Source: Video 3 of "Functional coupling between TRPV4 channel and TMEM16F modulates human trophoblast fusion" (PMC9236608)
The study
The authors use BeWo cells, a human choriocarcinoma trophoblast line, to ask how TMEM16F, a calcium-activated scramblase that moves phospholipids between the two leaflets of the plasma membrane, is switched on. They test TRPV4, a calcium-permeable channel, using drugs, siRNA, imaging and patch clamp.

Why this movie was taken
It films wild-type BeWo cells given 0.2 nM GSK101, a specific TRPV4 agonist; other experiments use 20-30 nM. Red is the calcium dye Calbryte 594 (brighter when cytosolic calcium rises). Green is Annexin V-CF488 in the medium, which binds phosphatidylserine exposed on the outside of membranes. The paper notes Annexin V-positive debris in the culture before stimulation. Single panel, confocal, one image every 5 s by the methods; the printed clock runs from 00:00:00 to 00:09:25 (read as h:min:s). The moment of agonist addition is not marked in the frames shown; the methods describe 50 s of imaging before stimulation, but whether the movie includes it is unsure. Scale bar 20 µm.

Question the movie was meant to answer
What happens, if anything, to the calcium signal and to Annexin V labelling at this low agonist dose, when and where?

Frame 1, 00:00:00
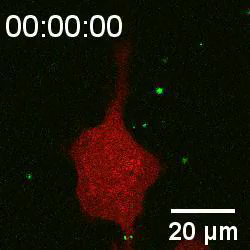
This BeWo trophoblast appears to be at rest, with its phosphatidylserine still hidden from the medium. In cells generally, flippases keep this lipid on the inner leaflet of the plasma membrane, while pumps hold cytosolic calcium near 100 nM, some ten-thousand-fold below the level outside. TRPV4 can open a path down that gradient. If enough calcium reaches TMEM16F, the scramblase lets lipids cross between leaflets and phosphatidylserine appears outside, where Annexin V can bind it. Trophoblasts are thought to use this exposure when they fuse into the syncytiotrophoblast. The experiment asks whether a very low GSK101 dose opens enough TRPV4 to raise calcium, and whether any rise is enough to engage TMEM16F.

The cell is spread and attached, with one long process and a shorter one opposite, and its margin is smooth and free of blebs. Calbryte fills it at a modest, fairly even level; the slightly brighter grains on one side of the body are probably dye held in organelles, though one frame cannot exclude local calcium. Annexin V outlines none of the cell body. It marks scattered particles, most likely the pre-existing debris, including two beside the shorter process that may be stuck to it. Later frames must be judged against this baseline.

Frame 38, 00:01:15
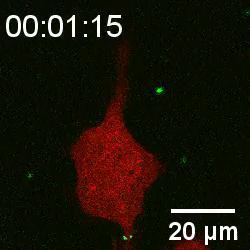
The central cell still holds calcium near its resting level and keeps its phosphatidylserine inside. Over 75 s Calbryte shows no sustained rise in its body, and no wave enters either process. A neighbouring BeWo cell, of which only the edge is in view, may be starting to gain calcium: it is steady until about 01:00, then brightens a little in several successive images, although an edge moving into focus could do the same. In the same study's 20 nM movies calcium first jumps 45-60 s into the recording, so the drug has probably been present here for only 15-30 s. This is not yet evidence that the dose is ineffective; in the central cell pumps may be clearing any entry through the few open TRPV4 channels.

The small dark spots in the cytoplasm are probably vesicles or droplets that exclude the dye. Annexin V does not label the smooth cell margin. Two particles near the base of the long process are gone within 10 s, as loose debris would be. The pair at the shorter process stays put and brightens by about a third while the settled particles do not. Because this begins before the drug could act, it may be Annexin V still binding lipid that was already exposed, or a small focus shift.

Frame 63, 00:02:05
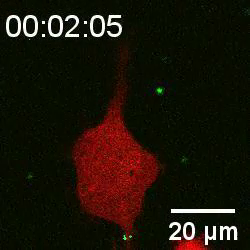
A neighbouring BeWo cell has raised its calcium, while the central cell stays close to rest. Only the neighbour's edge is in view, below the central cell's body. Its Calbryte signal creeps up from about 01:05, climbs steeply from about 01:45 and is more than three times its resting level by 02:00-02:05. The central cell gains less than a tenth, which argues against a general change in illumination or focus, although the neighbour swelling or shifting into the plane could contribute.

If the agonist is in the bath, a slow foot followed by a steep climb would fit calcium entering through TRPV4 until it triggers a larger release from the ER. At a dose that opens few channels, differences in TRPV4 number or pump capacity could make one cell respond before another. A spontaneous calcium transient remains possible.

Annexin V labels neither the neighbour's visible edge nor the central cell's margin. The pair of particles at the shorter process keeps its place but is brighter than at 01:15, while settled particles elsewhere have dimmed; it has not spread along the membrane. Scrambling is therefore not detectable along the visible margins, even where calcium is raised.

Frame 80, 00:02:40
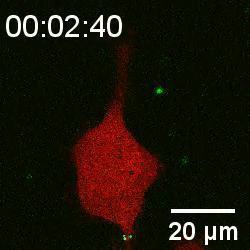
The neighbouring BeWo cell is bringing its calcium back down, just as the central cell begins to gain calcium. The neighbour's Calbryte signal stays high until about 02:15 and is back at its resting level by 02:40, so its steep rise was a transient about half a minute wide at half height. Its visible edge shrinks as it dims, so a focus change may contribute at such a small sliver. Pumps in the plasma membrane and ER have probably overtaken the influx or release. TRPV4 is also known to be inhibited by the calcium it admits, so its channels may have partly closed.

The central cell shows a small bump around 02:15, then brightens in three successive images from 02:25 to stand about a sixth above rest by 02:40. The gain is spread through the body with no front. Its order, following the neighbour's pulse, could reflect a signal passed between cells, or only different thresholds to the same weak agonist.

Annexin V still labels neither cell's visible margin. In other cells TMEM16F scrambling often lags calcium, so a pulse this short may not engage it detectably.

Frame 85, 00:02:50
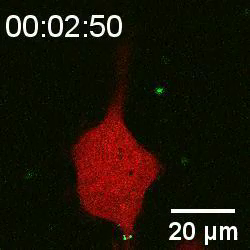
The central BeWo cell is now clearly gaining calcium. Calbryte across its body rises in every image and stands about 30% above rest by 02:50, far more than the roughly 1% flicker between frames. The increase is spread through the body and no bright front sweeps it, as expected if TRPV4 channels scattered over the membrane admit calcium faster than pumps remove it; an ER release would more often begin at one site and peak within seconds. The neighbour stays dim after its transient, which argues against brighter illumination and shows that the two cells respond out of step.

Annexin V still forms no continuous outline on the central cell. A few faint specks appear at its margin near the shorter process and along the adjacent side, but only in the latest image and at about the strength of the background noise. They could be drifting debris or the first exposed phosphatidylserine; only specks that persist and grow in place would point to TMEM16F scrambling. The pair of particles at the shorter process keeps its place.

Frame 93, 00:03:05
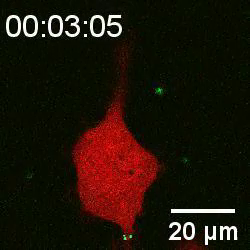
The central BeWo cell keeps gaining calcium: Calbryte in its body rises through every image to nearly one and a half times its resting level by 03:05. The increase has no bright front and reaches the periphery as well as the middle, while the neighbour stays dim, which argues against a general increase in illumination. A ramp this steady fits calcium entering through a modest number of TRPV4 channels and outpacing the pumps more than one sudden ER release, though the movie does not report the source. The base of the long process brightens with the body and its outer part only slightly.

The faint Annexin V specks at the margin seen at 02:50 are gone by 02:55, so they were probably noise or passing debris, not early phosphatidylserine exposure. The pair at the shorter process persists without spreading, and no scrambling by TMEM16F is detectable along the margin.

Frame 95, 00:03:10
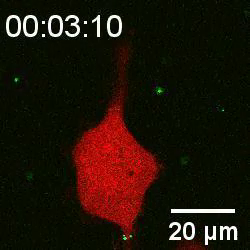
The central BeWo cell continues its calcium rise into the long process. Calbryte in the body is about one and a half times its resting level at 03:10, and the process now brightens too, strongly at its base and more weakly further out. No front can be seen travelling along it at this frame rate, so calcium either spreads from the body between images or enters along the process itself. Focus affects such a thin structure, so its smaller gain is less certain than the body's. The neighbour stays dim, which argues against brighter illumination.

Phosphatidylserine exposure remains undetectable on this cell's margin, since Annexin V does not outline the body or the process. The new Annexin V particles lie well away from the cell and appear within one frame, so they are probably drifting debris, and the pair at the shorter process has not spread. The calcium gain so far has not visibly engaged TMEM16F.

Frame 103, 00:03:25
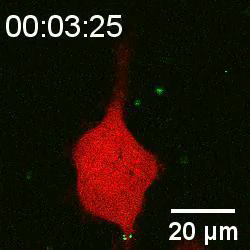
The central BeWo cell is still raising its calcium, with Calbryte in the body about two thirds above rest by 03:25 and the long process holding its own gain. The rise is no longer explicable as flicker or as a shared imaging change, since it has continued for nearly a minute while the neighbour's edge remains dim. It is not uniform: the side of the body holding the dark vesicles and bright grains gains proportionally less than the rest. Dye already trapped in organelles there would add a constant signal and dilute the cytosolic change, so this need not mean less calcium. A sustained excess of TRPV4 entry over pumping could give this ramp, perhaps with some ER release.

TMEM16F scrambling remains undetectable along the margin, since Annexin V outlines no part of the cell. A loose particle near the base of the long process at 03:15 is not in the same place at 03:25, as expected of drifting debris, and the pair at the shorter process has not spread.

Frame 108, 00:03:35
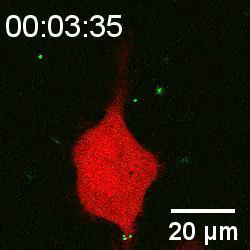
The central BeWo cell is now approaching a doubling of its Calbryte signal, at about 1.8 times rest by 03:35. The broad region away from the dark vesicles looks brightest, but the periphery gains at least as much in proportion, so calcium is rising through the whole body and not only where the cell is thick. The long process keeps its gain and the neighbour remains low. With no front sweeping the cell, sustained entry outpacing the pumps remains more plausible than one large ER release.

Phosphatidylserine exposure is still not detectable along the body or the process. A short Annexin V streak appears about 5 µm off the body at 03:35. It could be debris drifting into the plane, or a fine membrane fibre that has begun to expose the lipid. Two particles near the base of the long process stay nearly in place from 03:25 to 03:35, but off the cell, and one is the large settled particle present from the start.

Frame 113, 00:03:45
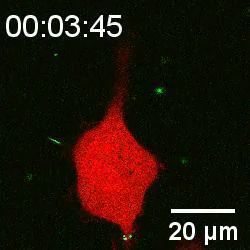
The central BeWo cell is still gaining calcium, though more slowly: Calbryte in the body rises a further few percent to nearly 1.9 times rest by 03:45, and the long process and neighbour stay level. A decelerating climb suggests that extrusion is catching up with entry, as expected when calcium activates the plasma-membrane pump through calmodulin, or that some TRPV4 channels are closing.

The streak beside the body persists in one place and Annexin V labels it more strongly through 03:45. It is about 4 µm long and about 5 µm off the visible margin. In the same study's 20 nM movie, Annexin V first marks fine fibres and blebs around the cell, so a membrane fibre too thin for Calbryte to show is a real alternative to rod-like debris settling into the plane. One of the particles near the base of the long process has nearly vanished, as loose debris would. The margin itself remains unlabelled, so TMEM16F scrambling is still undetected on the cell body.

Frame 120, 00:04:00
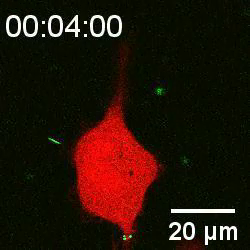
The central BeWo cell has about doubled its resting Calbryte signal by 04:00, and the rise is flattening. The broad bright region now covers most of the body except the vesicle-rich side, and only a small part of it reaches the top of the displayed range, so the flattening is mostly real. The base of the long process brightens with the body, while its outer part stays level and its tip keeps its place. The neighbour stays dim. Entry and extrusion are probably nearing balance at this higher level, with TRPV4 entry the likely source and ER release a possible addition.

Phosphatidylserine exposure remains undetectable along the margin even though calcium in this cell has been well above rest for about a minute: Annexin V there is no brighter than off the cell. The pair at the shorter process has not spread. The rod beside the body stays in place and reaches about 4.5 µm without joining the cell, so it could be settled debris or an isolated fibre.

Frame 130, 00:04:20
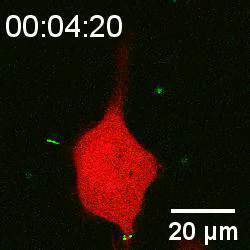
The central BeWo cell has passed the peak of its calcium rise. Calbryte in the body holds at about twice rest until 04:10, then falls in each of the next two images, to about 1.85 times rest at 04:20. The climb took about 100 s from its start near 02:30. As calcium begins to fall, extrusion must now exceed entry, because pumps have been stimulated, TRPV4 channels have closed, or both; no second, regenerative release follows. The neighbour stays dim, and the long process still holds its gain with its tip in place.

TMEM16F scrambling remains undetectable along the margin through this peak, as Annexin V outlines neither the body nor the process. A bright particle beside the base of the process appears only at 04:10, as drifting debris would. The rod tilts slightly while its end nearer the cell barely moves, so it is loosely held, either debris or a flexible fibre.

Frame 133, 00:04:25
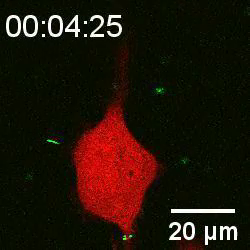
The central BeWo cell is clearing its calcium rapidly. Calbryte drops across the body in one 5 s step, from about 1.85 to 1.7 times rest at 04:25, the third fall in a row, and the long process drops with it. The neighbour's edge stays low and about the same, so illumination has not changed. Pumps are overtaking the remaining entry, as they probably did in the neighbour. A fall this much faster than the rise suggests that entry has largely stopped, for example because calcium has inactivated TRPV4, while pumps remain strongly stimulated.

Phosphatidylserine exposure remains undetectable, because Annexin V labels neither the body's margin nor the process. The rod keeps its place, and the pair at the shorter process shows no clear spread along the membrane, so nothing along the margin yet indicates that TMEM16F is active.

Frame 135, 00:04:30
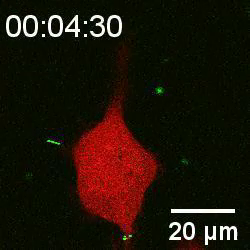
The central BeWo cell continues to clear its calcium: Calbryte falls again across the body, to about one and a half times rest at 04:30, and the broad brighter region has largely evened out. The base of the long process falls as well. The neighbour's edge stays about as bright, which argues against dimmer illumination, and the drop is too large and too evenly spread for a small focus shift, although one may add to it because a dark vesicle fades while the rod and the pair look crisper. Pumping with little remaining entry explains a fall of this speed.

Phosphatidylserine exposure remains undetectable: Annexin V leaves the body margin and long process unlabelled, and the pair has not spread along the membrane. TMEM16F shows no detectable scrambling at the margin even after calcium has stayed above half its peak rise for more than a minute.

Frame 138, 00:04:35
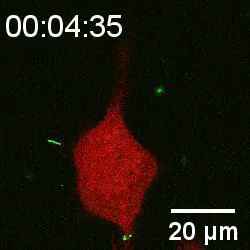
The central BeWo cell keeps losing calcium at the same fast pace: Calbryte is lower across the body at 04:35, little more than a quarter above rest, with no receding front and no patch that stays high. The rod and the larger settled particle stay about as sharp as at 04:30 and the neighbour's edge has not dimmed, so this is a real calcium fall. Pumps are returning the cell toward rest in about half a minute, much as in the neighbour, although its climb was far slower. The base of the long process dims with the body.

TMEM16F scrambling remains undetectable along the margin, as Annexin V labels neither the body nor the process and the pair at the shorter process has not spread. A tiny speck beside the body is new, separate from the membrane and seen in one image only, so it is probably debris or noise.

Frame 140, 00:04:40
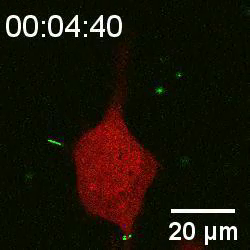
The central BeWo cell has almost finished clearing its calcium: Calbryte falls across the whole body to within about a tenth of rest by 04:40, again without a receding front. The fall from the peak has taken about 30 s, against about 100 s for the rise, so this was a single transient with a slow ramp and a fast recovery. That shape is unlike a typical ER spike, which rises faster than it decays, and fits gradual entry that was then cut off while pumps stayed active. Small dark vesicles reappear in the mid-body as the surrounding cytosol dims.

Two small bright grains stand out in the lower body. The one nearer the shorter process was already faintly present at 04:35, so they are more likely dye held in organelles, unmasked by the fall, than local calcium release.

TMEM16F scrambling remains undetectable along the margin: Annexin V leaves it unlabelled, and the pair has not spread. The tiny speck beside the body is gone, as noise or debris would be, and a new particle near the long process lies clear of the membrane.

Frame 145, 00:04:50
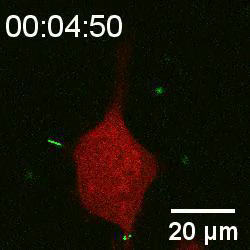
The central BeWo cell is back at its resting calcium. Calbryte in the body settles at its pre-rise level by 04:45-04:50, with no second rise and no front entering the long process, and the neighbour's edge also stays low. TRPV4 entry, if the agonist is still opening a few channels, is again matched by pumping. The outline of the body also looks slightly smaller than at the calcium peak, which could be a mild contraction or a change in focal level.

The two bright grains in the lower body stay in nearly the same places through 04:45, and the one farther from the shorter process is still distinct at 04:50. That persistence favours dye held in organelles over brief local calcium release.

TMEM16F scrambling remains undetectable along the margin after the transient, as Annexin V labels neither the body nor the long process and the pair at the shorter process has not spread. The rod persists at about 5 µm long. The particle that was new at 04:40 is gone by 04:45, as drifting debris would be.

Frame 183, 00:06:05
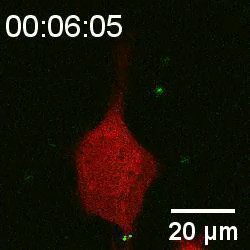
The neighbouring BeWo cell has had a second calcium rise, about four minutes after its first. Calbryte at its visible edge stays low through 05:30, climbs steeply from 05:35, peaks at about 05:50 somewhat below the first pulse, and is already falling at 06:05. Recurrence suggests repeated transients, perhaps weak TRPV4 entry intermittently triggering ER release, with pumps and store refilling setting the gap. Knockout cells lacking TMEM16F, filmed at the same dose in this study, also show repeated transients, so these pulses need no scramblase. Spontaneous activity remains possible, and so does a contribution from the edge shifting into focus.

The central cell does not share the rise. Its body stays at rest after its own transient, and its long process shows no calcium front.

Annexin V outlines neither cell's visible margin, and the pair at the shorter process has not changed over this interval. TMEM16F scrambling is therefore undetectable at the margins beside the second rise. The rod shortens from about 05:10, beginning at its cell-facing end, and is nearly gone by 05:50, as something tilting or sinking out of the focal plane would.

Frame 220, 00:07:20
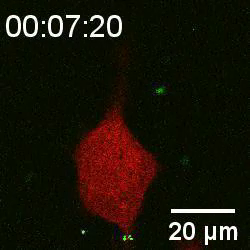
The neighbouring BeWo cell has cleared its second calcium rise, which was therefore another transient, lasting roughly half a minute like the first. Calbryte at its visible edge is falling through 06:15, is dim by 06:35 and stays low through 07:20. Two similar pulses about four minutes apart, with a return to low signal after each, fit brief ER release cleared by pumps better than steadily building TRPV4 entry. Whether GSK101 drives them remains unproven. The middle of the central cell brightens by about 5% at 06:15 without its long process, so a small focus or shape change is more likely than a new calcium rise; the process grows fainter but its tip keeps its place.

Annexin V outlines neither cell's visible margin, but it labels the shorter process more strongly. At about 06:15 a new spot appears beside the existing one on one flank, then persists, so the pair becomes two close doublets on either side of the process; total label there is about a third higher by 07:20, while the settled particle near the long process does not brighten. This could be very local phosphatidylserine exposure, captured vesicles or debris coming into focus. A new particle about 5 µm off the body is probably debris.

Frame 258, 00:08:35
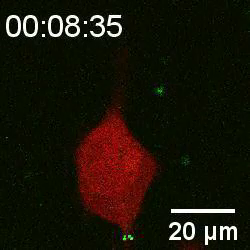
The central BeWo cell keeps its calcium near rest, with its pumps probably matching any weak TRPV4 entry. Calbryte in the body shows no sustained rise through 08:35. The middle looks slightly brighter than the periphery in the later images, but the dark vesicles blur at the same time, so focus may explain it. The long process stays faint with its tip in place, which argues against retraction.

The neighbouring cell also stays low, with no third transient detectable. Its first two pulses began about four minutes apart, so another on that rhythm would be due only at about 09:25. This quiet spell therefore neither supports nor rules out repeated ER release.

Annexin V still outlines neither cell's visible margin. The cluster at the shorter process keeps its place but gains about another fifth in label, mostly on the flank where the new spot appeared, so it is the one place on the cell where exposed phosphatidylserine seems to accumulate, by scrambling, vesicle capture or a focus effect. The particle off the lower body fades by 07:30, as drifting debris would. If drug was added after a 50 s baseline, nearly eight minutes at this dose have exposed no detectable phosphatidylserine along the margins.

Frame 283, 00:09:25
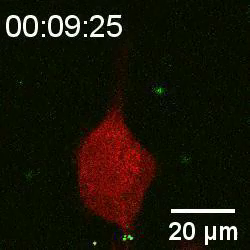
The central BeWo cell ends the movie with its calcium near rest and its margin free of detectable phosphatidylserine. Calbryte in the body and long process shows no sustained rise through 09:25. A grainy patch on one side of the body lies where bright grains were seen in the first image, so it is probably dye in organelles coming into focus. The neighbour's edge stays low, and the recording stops about when a third transient would be due, leaving its rhythm untested.

Annexin V leaves both cells' visible margins unlabelled. The cluster at the shorter process has stopped growing but carries about three times its starting label. The new particle near it lies off the membrane and is probably debris.

Over nine minutes, then, the central cell made one calcium transient, a slow climb to about twice its resting Calbryte signal at 04:10 and a fast recovery by 04:45, and the neighbour made two shorter pulses. None was followed by scrambling along the visible margins. At this dose, TRPV4 entry probably raises calcium too little to engage TMEM16F widely before pumps clear it. Very local exposure at the shorter process is possible, and this movie alone cannot show that the agonist caused the transients.

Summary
BeWo cells hide phosphatidylserine on the inner leaflet and keep cytosolic calcium low. GSK101 can open TRPV4, and calcium that outpaces the pumps may activate TMEM16F, exposing the lipid to Annexin V. The central cell begins at rest with an unlabelled margin. From about 02:30 its Calbryte signal climbs steadily through the whole body, reaches about twice its resting level at 04:10, then falls back within about 35 s, by 04:45. The base of the long process follows. A slow climb and fast recovery fit TRPV4 entry that is then cut off while pumps stay active, though ER release may contribute. A neighbour, visible only at its edge, makes two shorter pulses, peaking at about 02:05 and 05:50. Annexin V never outlines either visible margin. The small cluster at the shorter process, however, gains label to about three times its starting level, with a new spot at 06:15, and a rod about 5 µm long appears 5 µm off the body from 03:35 and is nearly gone by 05:50.

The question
Calcium clearly rises and recovers in the central cell, as 02:25, 03:10, 04:10 and 04:45 show, and in two pulses at the neighbour's edge (01:45–02:40 and 05:35–06:35). Neither cell keeps a raised plateau. Annexin V along the margin stays at background, including at 04:10 and 09:10, whereas in the study's 20 nM wild-type movie it rises severalfold over minutes. Calcium stayed above half of its peak rise for about 80 s, so a short pulse alone is not a full explanation; the modest level probably matters too. In the study's 0.2 nM knockout movie, cells also make transients, the first after about 02:20, so these need no TMEM16F, and no Annexin V builds up there. The movie thus shows no widespread scrambling, but leaves very local exposure at the shorter process open. It cannot prove that the agonist caused the transients: drug addition is unmarked, focus drifts, one cell is mostly out of view, and there is no vehicle control.

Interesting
1. The cells respond out of step: the neighbour pulses twice, and the central cell begins its one slow rise as the first pulse ends. TRPV4 abundance or ER excitability may differ, or the neighbour may have sent a signal, such as ATP. I am sure of the timing, not the cause. Image many cells with vehicle, a TRPV4 blocker, calcium-free medium, store depletion or purinergic blockers.

2. The central transient takes about 100 s to climb and about 35 s to fall, the reverse of a typical ER spike. Calcium may inactivate TRPV4 while calmodulin-stimulated pumps keep working. I am sure of the shape and only moderately sure of the reading. The outer long process gains much less, which could be focus or faster clearance. Use ratiometric z-stacks, pump inhibitors and patch clamp.

3. The Annexin V pair at the shorter process grows into two doublets on either side of it while settled debris elsewhere fades. It starts to brighten before the calcium rises, and its new spot appears as focus shifts, so slow Annexin V binding, captured vesicles, focus and local TMEM16F scrambling all remain possible. The transient rod could be debris or a fine exposed fibre. I am sure the cluster changed, but not why. Use a membrane marker, z-stacks and many TMEM16F-knockout cells.

